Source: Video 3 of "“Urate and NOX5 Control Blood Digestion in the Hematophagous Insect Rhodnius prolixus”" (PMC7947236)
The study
The authors use RNAi (double-stranded RNA injected into the body cavity) in adult mated females of the blood-sucking bug Rhodnius prolixus to test what two redox enzymes, the superoxide-producing NADPH oxidase NOX5 and the urate-producing xanthine dehydrogenase (XDH), do in the gut after a blood meal.

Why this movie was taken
It is one of a set recording movements of internal organs in live, blood-fed females. Wings and legs were removed and water drops placed on the dorsal abdominal cuticle so that organs show through. No fluorescent marker is used; in the authors' analysis dark areas are the anterior midgut (blood-filled) and white areas are ovary. Single panel, colour, scale bar 2 mm. The methods state 2-minute videos; the file has 194 frames (about 0.6 s apart if it covers the full 2 min) and no printed clock. The file has no descriptive caption: the treatment is unsure (control dsMal, dsXDH or dsNOX5; by file order possibly dsNOX5), as is the exact day after the meal.

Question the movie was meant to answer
Does the anterior midgut move in this insect, and if so how often, how strongly and where?

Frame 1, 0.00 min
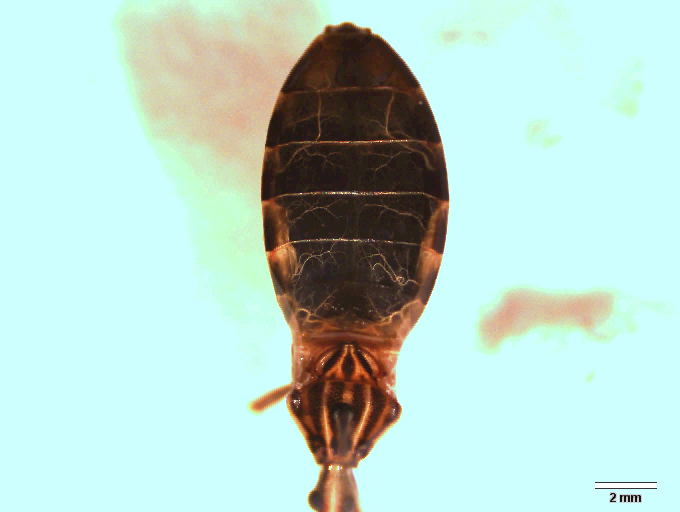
The anterior midgut of this *Rhodnius* female is still a large blood store, and it dominates the abdomen: a dark mass, opaque with ingested haemoglobin, lies beneath most of the transparent dorsal cuticle from the waist almost to the abdominal tip. In this insect the anterior midgut is known to take up the whole meal, pass water and salts to the haemolymph for rapid excretion, and then hold the concentrated blood, releasing it in portions to the posterior midgut for digestion. Its thin coat of visceral muscle can mix and propel the contents, under neural and hormonal control. Pale branching tracheae run over the dark mass, probably supplying air to the gut and neighbouring tissues, and they should serve as natural markers if the wall shifts. Paler tissue shows only along the anterior flanks; it may be ovary, although fat body or cuticle could look similar, so the gut still occupies most of the visible space.

The experiment asks whether losing NOX5's superoxide or XDH's urate alters gut contractions, but this female's treatment is uncertain. One frame shows filling, not motility; waves of the gut wall must be separated from whole-abdomen movements and twitching of the remaining limb stump beside the thorax.

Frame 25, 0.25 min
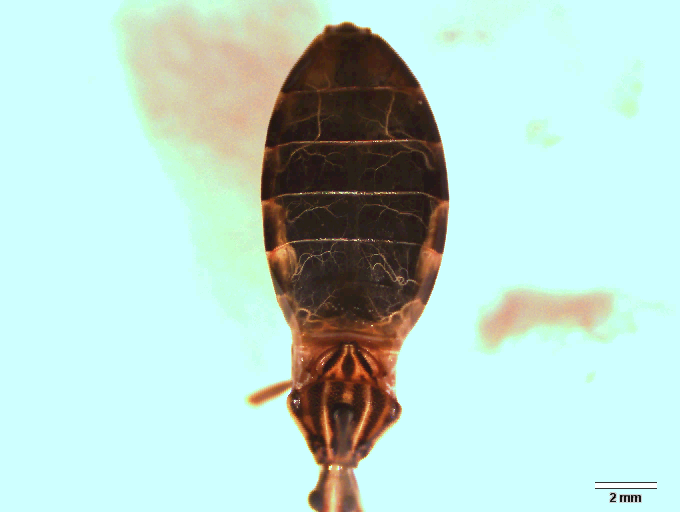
A peristaltic wave is already running along the anterior midgut when the recording begins, and it finishes within the first 4 s. Pale tissue bulges inward on both flanks just behind the foremost clear segment border, replacing the dark margin. The disturbance then passes backward on both sides, crossing the next borders and tugging the tracheae beside it, and fades in the rear segments by about 0.07 min. It covers roughly 4 mm at about 1 mm/s. Because it is bilateral and moves in sequence under cuticle that stays put, a ring of visceral muscle contracting progressively farther back is the likely cause: it narrows the blood-filled sac and lets neighbouring tissue move in. Complete front-to-rear waves of this organ, visible through the dorsal cuticle, are known in *Rhodnius* (PMC4405368). For the remaining 10 s the gut is quiet.

The female also swings her limb stump backward by about 5°, mostly in the first half of the interval, while the thorax stays in place. Surviving thoracic leg muscles probably rotate it at its base. One wave cannot point to NOX5 or XDH silencing.

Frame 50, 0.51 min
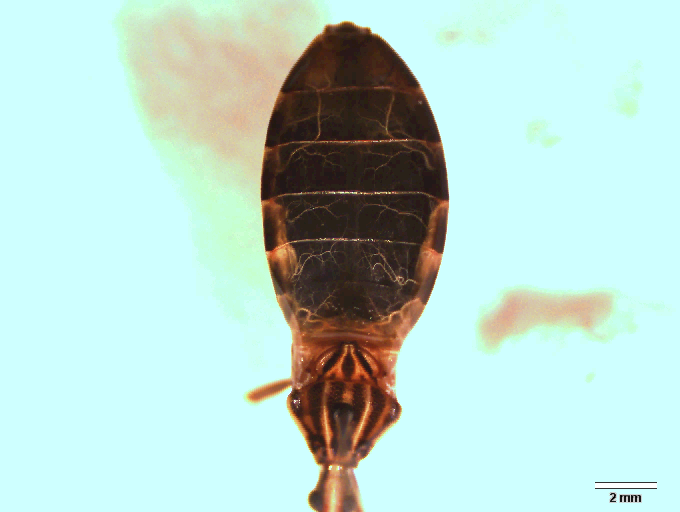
The midgut now rests between contractions. Its blood-filled sac occupies the same segments, the pale flanks hold their positions, and no inward bulge or constriction travels along either side. At the front end, a few fine tracheae just behind the waist shift slightly around 0.35 and 0.42 min, but the edge of the dark mass stays where it was. Such small local movements could be weak contractions of the foremost gut wall, which do not spread; haemolymph moving around the tracheae would look similar.

The limb stump is not simply creeping: it drifts about 1° forward, then from about 0.44 min begins a second backward swing, ending some 2 to 3° closer to the abdomen. Its thoracic muscles, or elastic recoil of the damaged joint, are therefore still moving it independently of the gut. The pause shows only that waves are not continuous in this female, and the treatment cannot be inferred.

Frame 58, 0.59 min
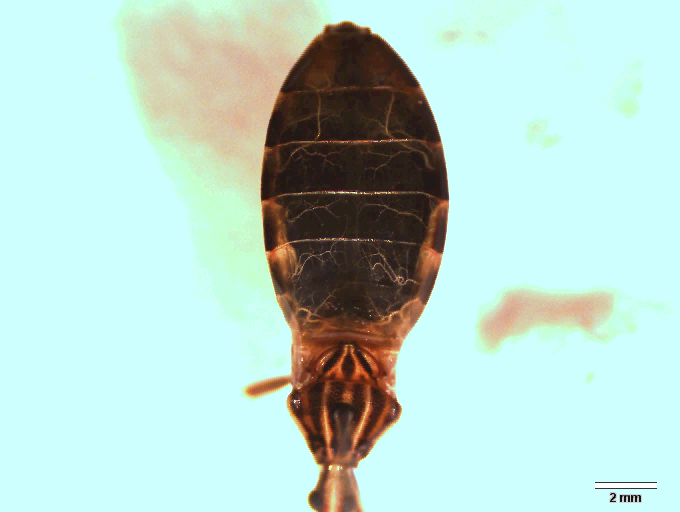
The midgut stays quiet over these 5 s, from its front end to the rear segments. The dark, blood-filled edge just behind the waist keeps its position, the fine tracheae over it keep their arrangement, and neither flank bulges inward. Only a few reflections on the wet cuticle flicker, as the whole abdomen edges very slightly toward its tip. The visceral muscle is therefore probably at rest or holding steady tone around the stored meal, though contractions too shallow to move the wall beneath opaque blood would be missed.

The main movement is skeletal. The limb stump swings about 4° toward the abdomen, at 0.7 to 0.8° per second, one of its faster phases so far, while the thorax beside it stays fixed. Thoracic muscle probably drives it, although passive recoil of the cut limb's joint is possible. Neither the quiet gut nor the swing identifies the treatment.

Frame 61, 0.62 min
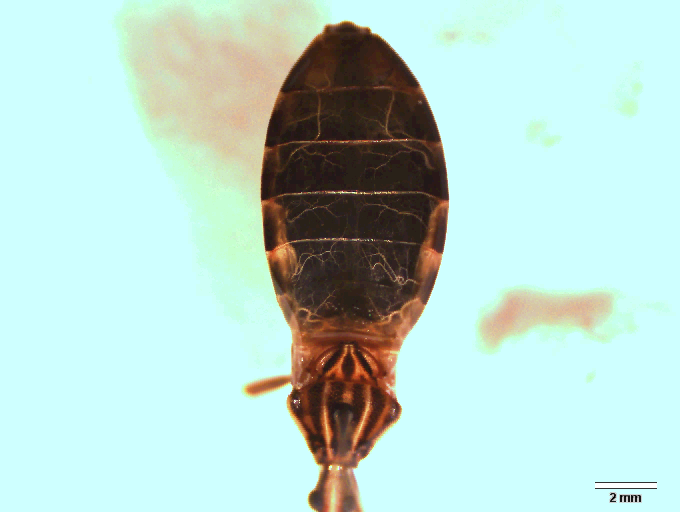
The midgut remains still for another 2 s. The blood-filled edge behind the waist neither advances nor withdraws, the fine tracheae beside it keep their pattern, and the flanks show no inward movement. The visceral muscle is probably still between contractions, since nothing moves in either direction at the front or along the sac.

The limb stump continues its backward swing, turning about 1 to 2° more toward the abdomen while the thorax holds still, so thoracic muscle or recoil at its joint is still acting while the gut rests. This interval is too short to give a contraction rate.

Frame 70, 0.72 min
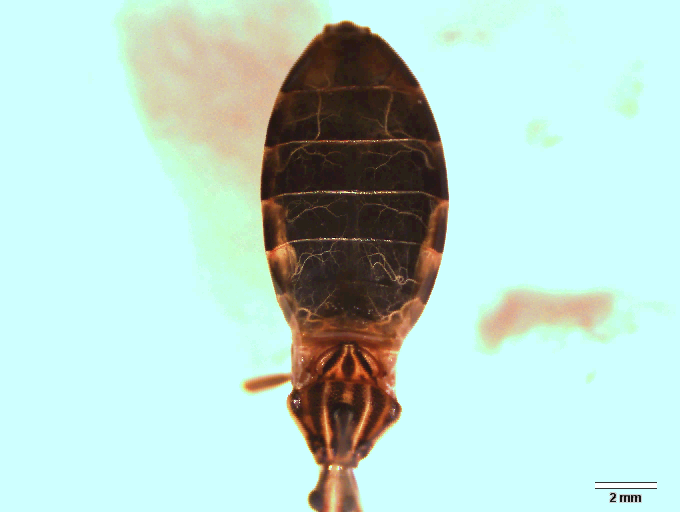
The midgut is still resting over these 6 s. Along the waist, one looped trachea on the side away from the limb stump shifts by a fraction of its width, mostly with the slow rearward creep of the whole abdomen, and the blood-filled edge beside it does not move. Neither flank bulges inward, so no contraction ring is passing and the stored blood is not visibly displaced.

The abdomen itself lengthens minutely: its segment borders move together toward the tip by about 0.01 mm while the thorax stays fixed, so the stretch lies at the waist. Intersegmental muscle or a little more internal pressure could cause it, separately from the gut. The limb stump swings a further 3 to 4° toward the abdomen, still slowly and independently. Neither movement points to a particular treatment.

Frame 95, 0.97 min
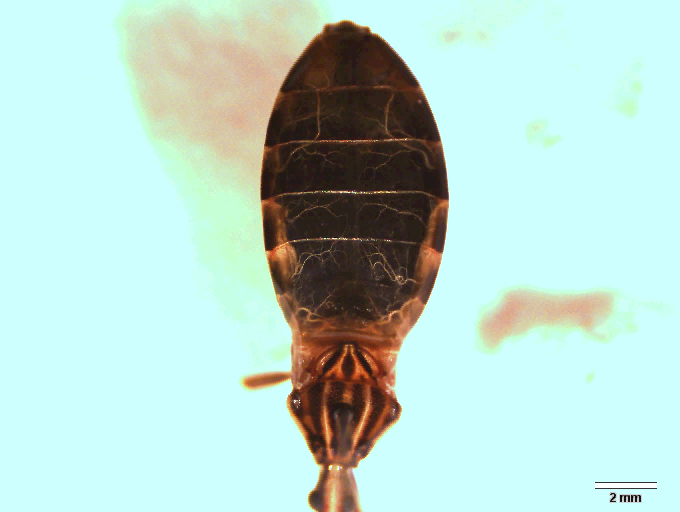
The midgut's pause continues through these 15 s, with only small local movements that do not join into a wave. Around 0.75 min the fine tracheae beside the waist, on the side away from the limb stump, shift slightly; over the next several seconds a long trachea in one of the rear segments on the same side bends by about 0.03 mm. The flanks between them stay still, so no contraction ring connects the two places. Weak local tone changes in the gut wall, or haemolymph moving around the tracheae, could explain each.

The bulk of the stored meal is not visibly mixed or pushed toward the posterior midgut. Apart from the wave at the start, nearly a minute has passed without propagated motility, though shallow waves could be hidden by the opaque contents. The limb stump turns about 3° farther toward the abdomen, slowing as it goes, probably under slow thoracic muscle tone. The treatment remains undetermined.

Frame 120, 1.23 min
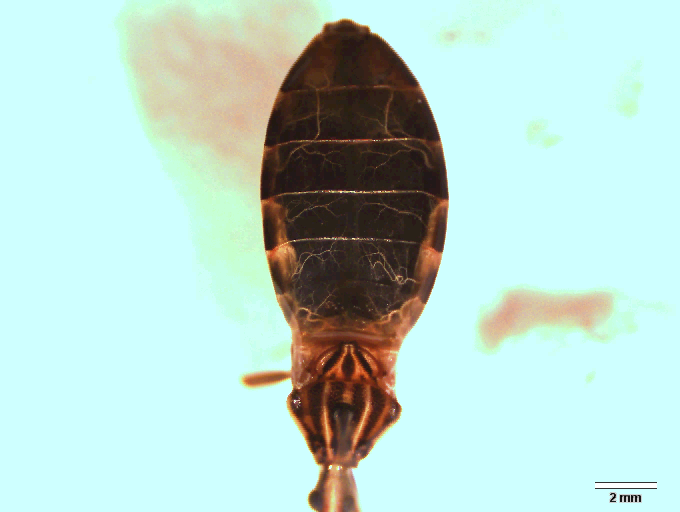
The midgut stays quiet for another 15 s apart from one small movement at its front. Around 1.11 min the looped trachea beside the waist, on the side away from the limb stump, is displaced slightly, as if the foremost gut wall or tissue attached to it had twitched. The flanks behind it do not bulge and no wave follows, so the muscle's activity, if this is gut, stays local. Haemolymph moving around the trachea would look the same.

This makes more than a minute without a propagated contraction. The visceral muscle is probably holding low, steady tone around the stored meal, though shallow contractions could be hidden by the opaque blood. The abdomen is meanwhile lengthening slowly, mostly near its tip, which suggests body-wall muscle or internal pressure rather than the gut. The limb stump turns another 1 to 2° toward the abdomen. Such a pause could occur in a control or a silenced female.

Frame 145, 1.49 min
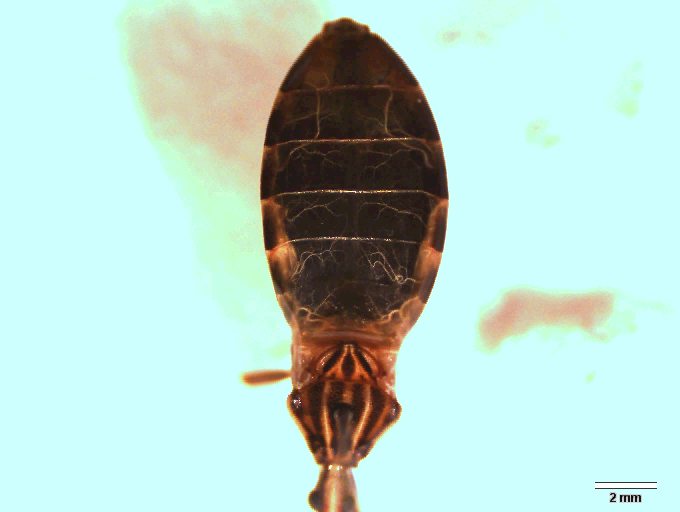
The midgut wakes from its long pause. At about 1.24 min, and again near 1.38 min, pale tissue on the limb-stump flank pushes inward by less than 0.1 mm beside the foremost clear segment border, and the disturbance spreads only a segment or so toward the tip before fading, barely reaching the other flank. These look like weak contractions that fail to propagate far.

A stronger one then begins at about 1.45 min: the tissue and tracheae behind the waist shift on the stump side, and within about 3 s the inward movement has travelled back into the foremost segment. The cuticle stays still beneath it, so a ring of visceral muscle is probably starting to sweep the blood-filled wall from its front end, as the known front-to-rear waves of this organ do (PMC4405368). Ovary contracting alone would not obviously start at the waist.

The limb stump turns another 1 to 2°, unconnected with the gut. A revival after more than a minute of quiet suggests clustered activity, but does not identify NOX5 or XDH loss.

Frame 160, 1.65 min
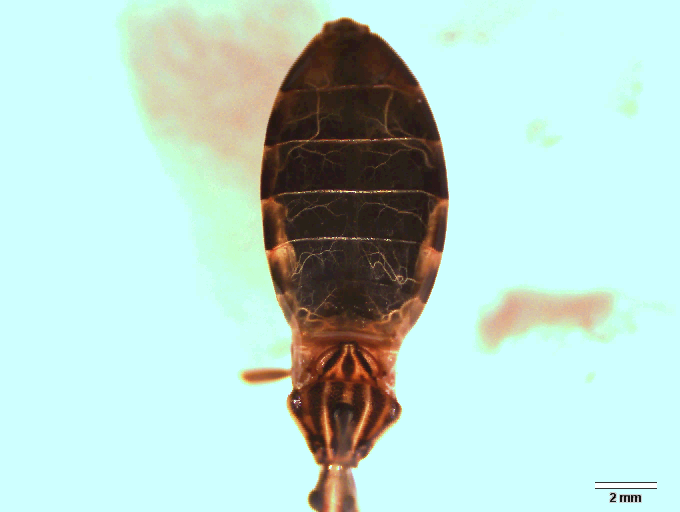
A complete peristaltic wave now travels the length of the visible midgut. Pale tissue on the limb-stump flank bulges inward by about 0.15 mm at the foremost clear border at about 1.51 min; the other flank follows at the same level within a second, and the paired bulges then run back through the rear segments, fading short of the abdominal tip by about 1.62 min. From waist to rear the wave takes about 9 s to cover roughly 7 mm, near 0.8 mm/s. Each place is narrowed for only a second or two, and the tracheae beside it are tugged and released while the segment borders hold still. Successive contraction of circular visceral muscle, squeezing the blood-filled wall inward, fits this best. In *Rhodnius* such waves are thought to help circulate haemolymph backward (PMC4405368); they probably stir the blood too.

As this wave dies away, another starts behind the waist at about 1.63 min and is entering the foremost segment as the interval ends. The limb stump creeps about 2° farther. The treatment remains undetermined.

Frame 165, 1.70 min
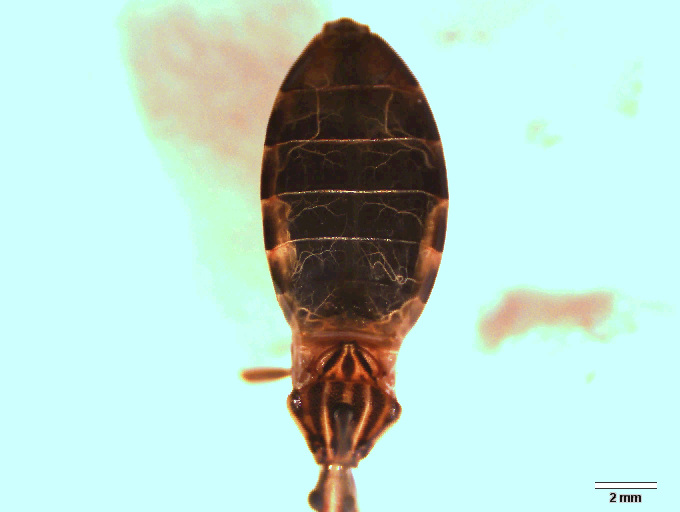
The second wave of this bout sweeps through the front half of the midgut. Over these 3 s the inward bulge on the limb-stump flank moves from the foremost segment across the clear border behind it, peaks there near 1.69 min at about 0.2 mm, and has reached the rear part of the next segment by the end. The opposite flank joins about half a second later. The tracheae beside the bulge are dragged with it, whereas the looped tracheae away from the flank and the segment borders hold still, so gut wall rather than cuticle is moving.

The bulge is somewhat larger than in the previous wave, and it follows about 10 s behind it, so the visceral muscle is contracting repeatedly and perhaps more strongly. A ring of contraction moving backward would push some blood along or past it, although the opaque contents hide the flow. The limb stump creeps less than 1° toward the abdomen.

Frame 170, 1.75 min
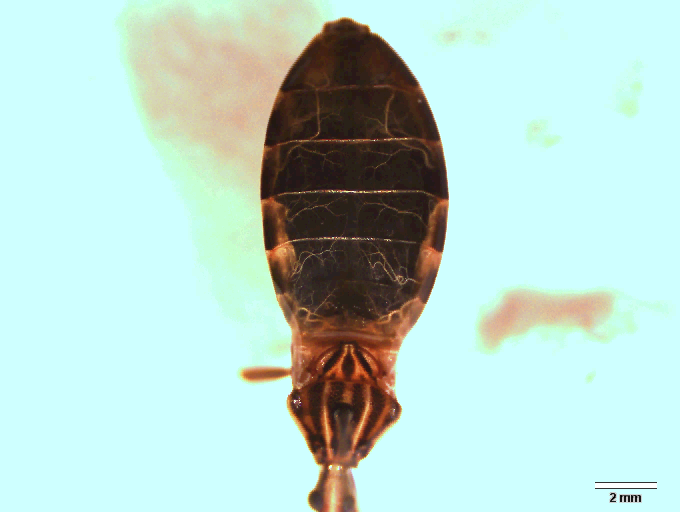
The second wave continues backward through the rear segments on both flanks. In about 3 s the inward movement leaves the segment behind the foremost clear border and passes two more borders, so that by the end pale tissue and tracheae are displaced on both sides of the segments near the tip. Behind it the stump-side margin springs most of the way back, as expected if the muscle ring relaxes and the blood's pressure pushes the wall outward again.

The two sides advance nearly together at roughly 1 mm/s, which supports one contraction encircling the sac rather than separate movements of the paired ovaries. The looped tracheae over the central midgut and the segment borders keep their shape, so the wave shows mainly at the margins, where the dark wall meets paler tissue. The limb stump barely moves.

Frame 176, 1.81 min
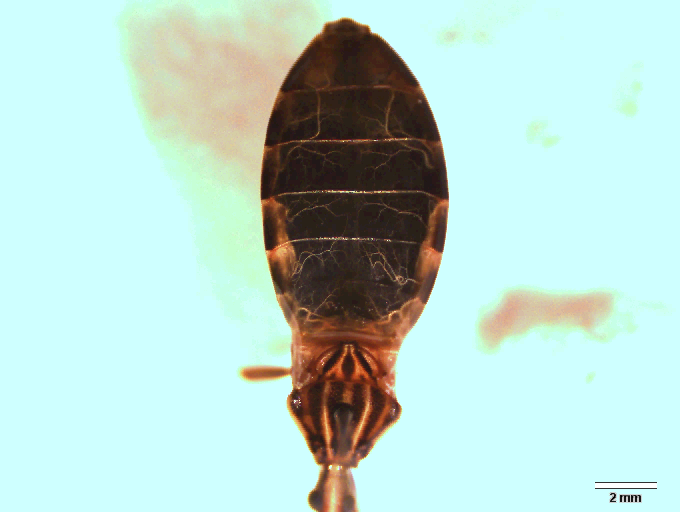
The second wave dies out near the rear of the abdomen, and the midgut goes quiet. In the first second or two the last paired displacements fade beside the rear segments on both flanks, and the tracheae they had pulled aside return. A fine trachea beside the waist, on the side away from the limb stump, also shifts slightly around 1.77 min, but nothing spreads from it. For the rest of the interval no new bulge appears at the front, so the visceral muscle is resting between waves.

The blood-filled sac keeps the same outline as before the wave, with the stump-side margin only slightly paler, so most of the wall has relaxed back and no large volume has been visibly moved out. The looped tracheae and segment borders hold still. The limb stump creeps very slightly toward the abdomen, consistent with the same slow thoracic muscle tone.

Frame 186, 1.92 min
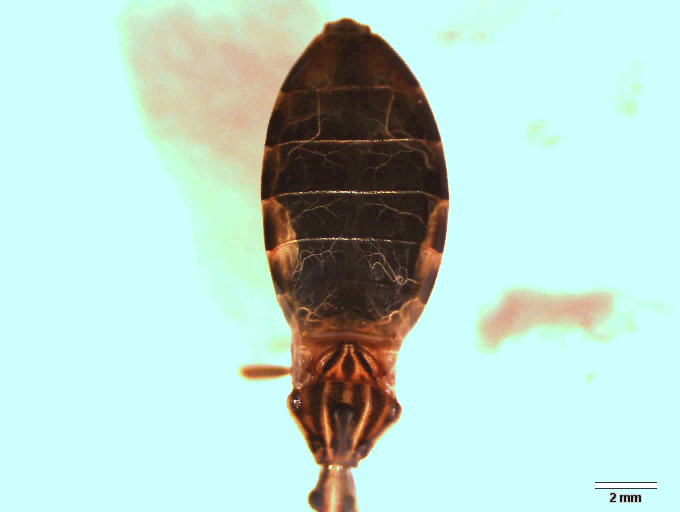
A third wave of the midgut starts and is the strongest so far. For about the first 3 s there is only a faint inward flicker beside the foremost clear border on the limb-stump flank. At about 1.87 min tissue and tracheae shift behind the waist on that side, and the inward movement travels back through the foremost segment, reaching the border about 3 s later. There pale tissue spreads inward by about 0.3 mm, replacing the midgut's dark margin and dragging nearby tracheae.

The cuticle holds still and the opposite flank has not yet moved, much as in the earlier waves, where it followed a fraction of a second to a second later. A contraction ring of visceral muscle passing backward is therefore the best reading. The pale tissue may be ovary or fat body carried by the wall; its own contraction is less likely, given the ordered spread from the waist. This wave began about 14 s after the previous one, against about 10 s before, so the rhythm is irregular. The limb stump barely moves.

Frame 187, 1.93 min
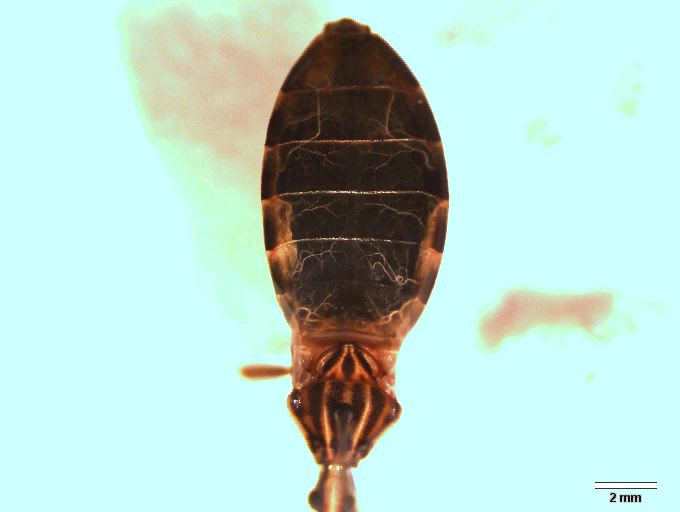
The wave moves on toward the abdominal tip within about 0.6 s. On the limb-stump flank the pale margin draws back beside the foremost clear border but widens at the rear end of the next segment, so the rounded bulge becomes a straighter-edged band. The opposite flank now begins to move inward at the level of that border. The cuticle and segment borders stay fixed, so the wall inside has moved.

This is what a ring of circular muscle contracting successively farther back would produce: the part just passed relaxes and refills with blood while the next part narrows. The tissue has shifted by about one millimetre along the flank in a single frame step, so the peak advances at over 1 mm/s here, within the uncertainty of such a short step. The central midgut is opaque, so any blood pushed ahead of the ring cannot be seen. The limb stump holds still, and the treatment remains undetermined.

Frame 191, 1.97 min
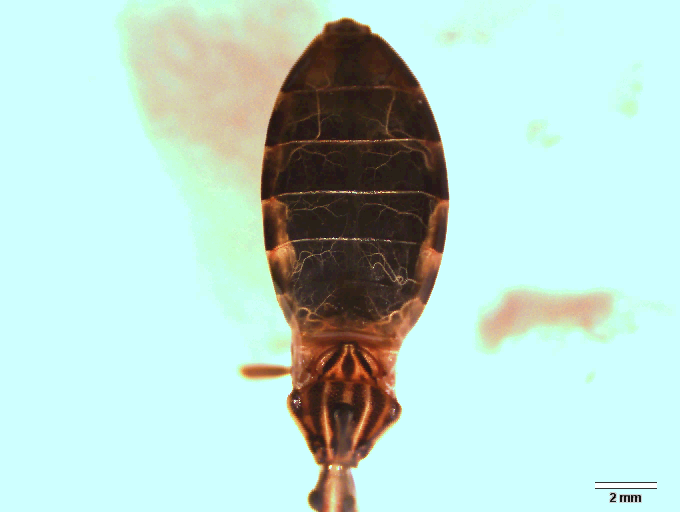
The third wave runs on into the rear segments while the front relaxes. Over these 2 to 3 s the pale band on the limb-stump flank narrows in the segment behind the foremost clear border, where the blood-filled midgut regains most of its dark margin. At the same time the inward displacement appears beside the next borders toward the tip on both flanks, bending the tracheae there. The narrowing at the front is therefore the trailing edge of a moving contraction, with blood pressure pushing the relaxed wall outward again.

Both sides advance together at about 1 mm/s beneath fixed cuticle, as a ring of visceral muscle around the sac should. One trachea beside the limb-stump flank does not return to its earlier shape, so some wall or attached tissue has been left slightly shifted. The wave carries no visible bulk of blood away, since the dark outline behind it looks much as before. The limb stump creeps minimally toward the abdomen, and nothing here assigns a treatment.

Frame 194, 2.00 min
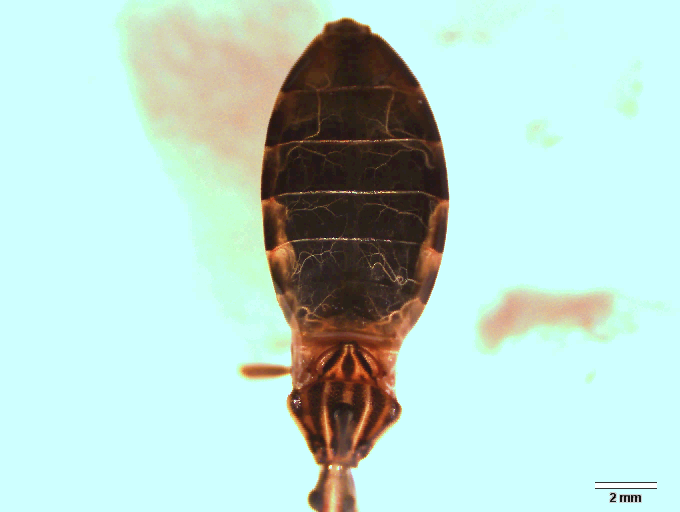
One midgut wave ends and another begins as the recording stops. The third wave reaches the rear segments on both flanks, displacing pale tissue and tracheae there in the last second or so. Before it has faded, tissue and tracheae behind the waist on the limb-stump side shift again, and this new inward movement is entering the foremost segment in the final frame. That is only about 7 s after the third wave started, so two contractions can occupy the sac at once. The midline edge of the blood and the waist cuticle stay in place.

Across the 2 min the midgut shows front-to-rear peristalsis in bursts: a wave at the start, more than a minute of near-quiet with two faint attempts late in it, then three complete waves of increasing size and the start of another. The stored blood keeps its outline, so these waves probably stir it and move haemolymph more than they empty the sac. Whether this timing is normal needs identified controls; this movie alone cannot implicate NOX5 or XDH. The limb stump is almost still.

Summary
The anterior midgut of *Rhodnius* is known to store the blood meal, remove its water and release the rest in portions for digestion. In this female the sac stays full, and its visceral muscle works in bursts of front-to-rear peristalsis. A wave is already under way at 0.00 min and leaves the rear segments by about 0.07 min. The gut is then nearly quiet for more than a minute, with only small trachea shifts near the waist and in one rear segment, and faint, poorly propagated contractions at about 1.24 and 1.38 min. Full waves start behind the waist at about 1.45, 1.63 and 1.87 min, each reaching the rear segments about 7 to 9 s later, and another starts at about 1.98 min. Each shows as pale tissue moving inward on both flanks in sequence, while the segment borders hold still and the margin springs back behind it. Muscle contraction and the identity of the pale tissue (ovary or fat body) are inferred. Meanwhile the limb stump turns about 30° backward, in two faster phases (the first 15 s and about 0.45 to 0.7 min), independently of the gut.

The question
Yes, the anterior midgut moves. How often: three complete waves in 2 min, plus the end of one and the start of another, clustered rather than regular; within the late burst, starts are about 10, 14 and 7 s apart. How strongly: the flank margin moves inward by about 0.15, 0.2 and 0.3 mm in the three complete waves, briefly and without visible bulk transfer of blood. Where: from just behind the waist to near the tip, on both sides, at about 0.8 to 1 mm/s. This matches the complete anterior-to-posterior crop waves counted through the dorsal cuticle in other *Rhodnius*, where they help move haemolymph backward (PMC4405368). The paper's two other movies show the same direction of travel, with about a dozen waves in one and six complete waves in the other, so this female has fewer. All three lack confirmed treatments and days, so the difference cannot be assigned to NOX5 or XDH. Opaque contents could still hide shallow contractions.

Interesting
1. The waves strengthen through the late burst after a long pause. This is clear in the flank displacement. Pacemaker recovery, a hormonal or neural drive, or lost damping as the body wall changes shape could explain it. Longer recordings, before and after applying serotonin, would help to separate these.

2. The waves are first visible on the limb-stump side, which leads the other flank by about 0.5 to 0.8 s at the same level. The contraction ring may start off-centre, or tilt may expose that margin earlier. My confidence is moderate; imaging the exposed gut from above and below would test it.

3. The abdomen lengthens slowly during the quiet phase, by about 0.06 mm at the segment borders and 0.11 mm at the tip by about 1.5 min, and the borders move about halfway back during the late burst while the tip stays mostly extended. Body-wall muscle or haemolymph pressure could do this, perhaps before excretion or egg laying; tilt could mimic it. Side-view filming with pressure recording would test it.

4. A faint patch outside the body beside the waist appears from about 0.6 min, during the stump's second swing, and persists. It might be haemolymph from a cut limb base or only displaced water. My confidence is low; injecting a dye into the haemolymph would show which.

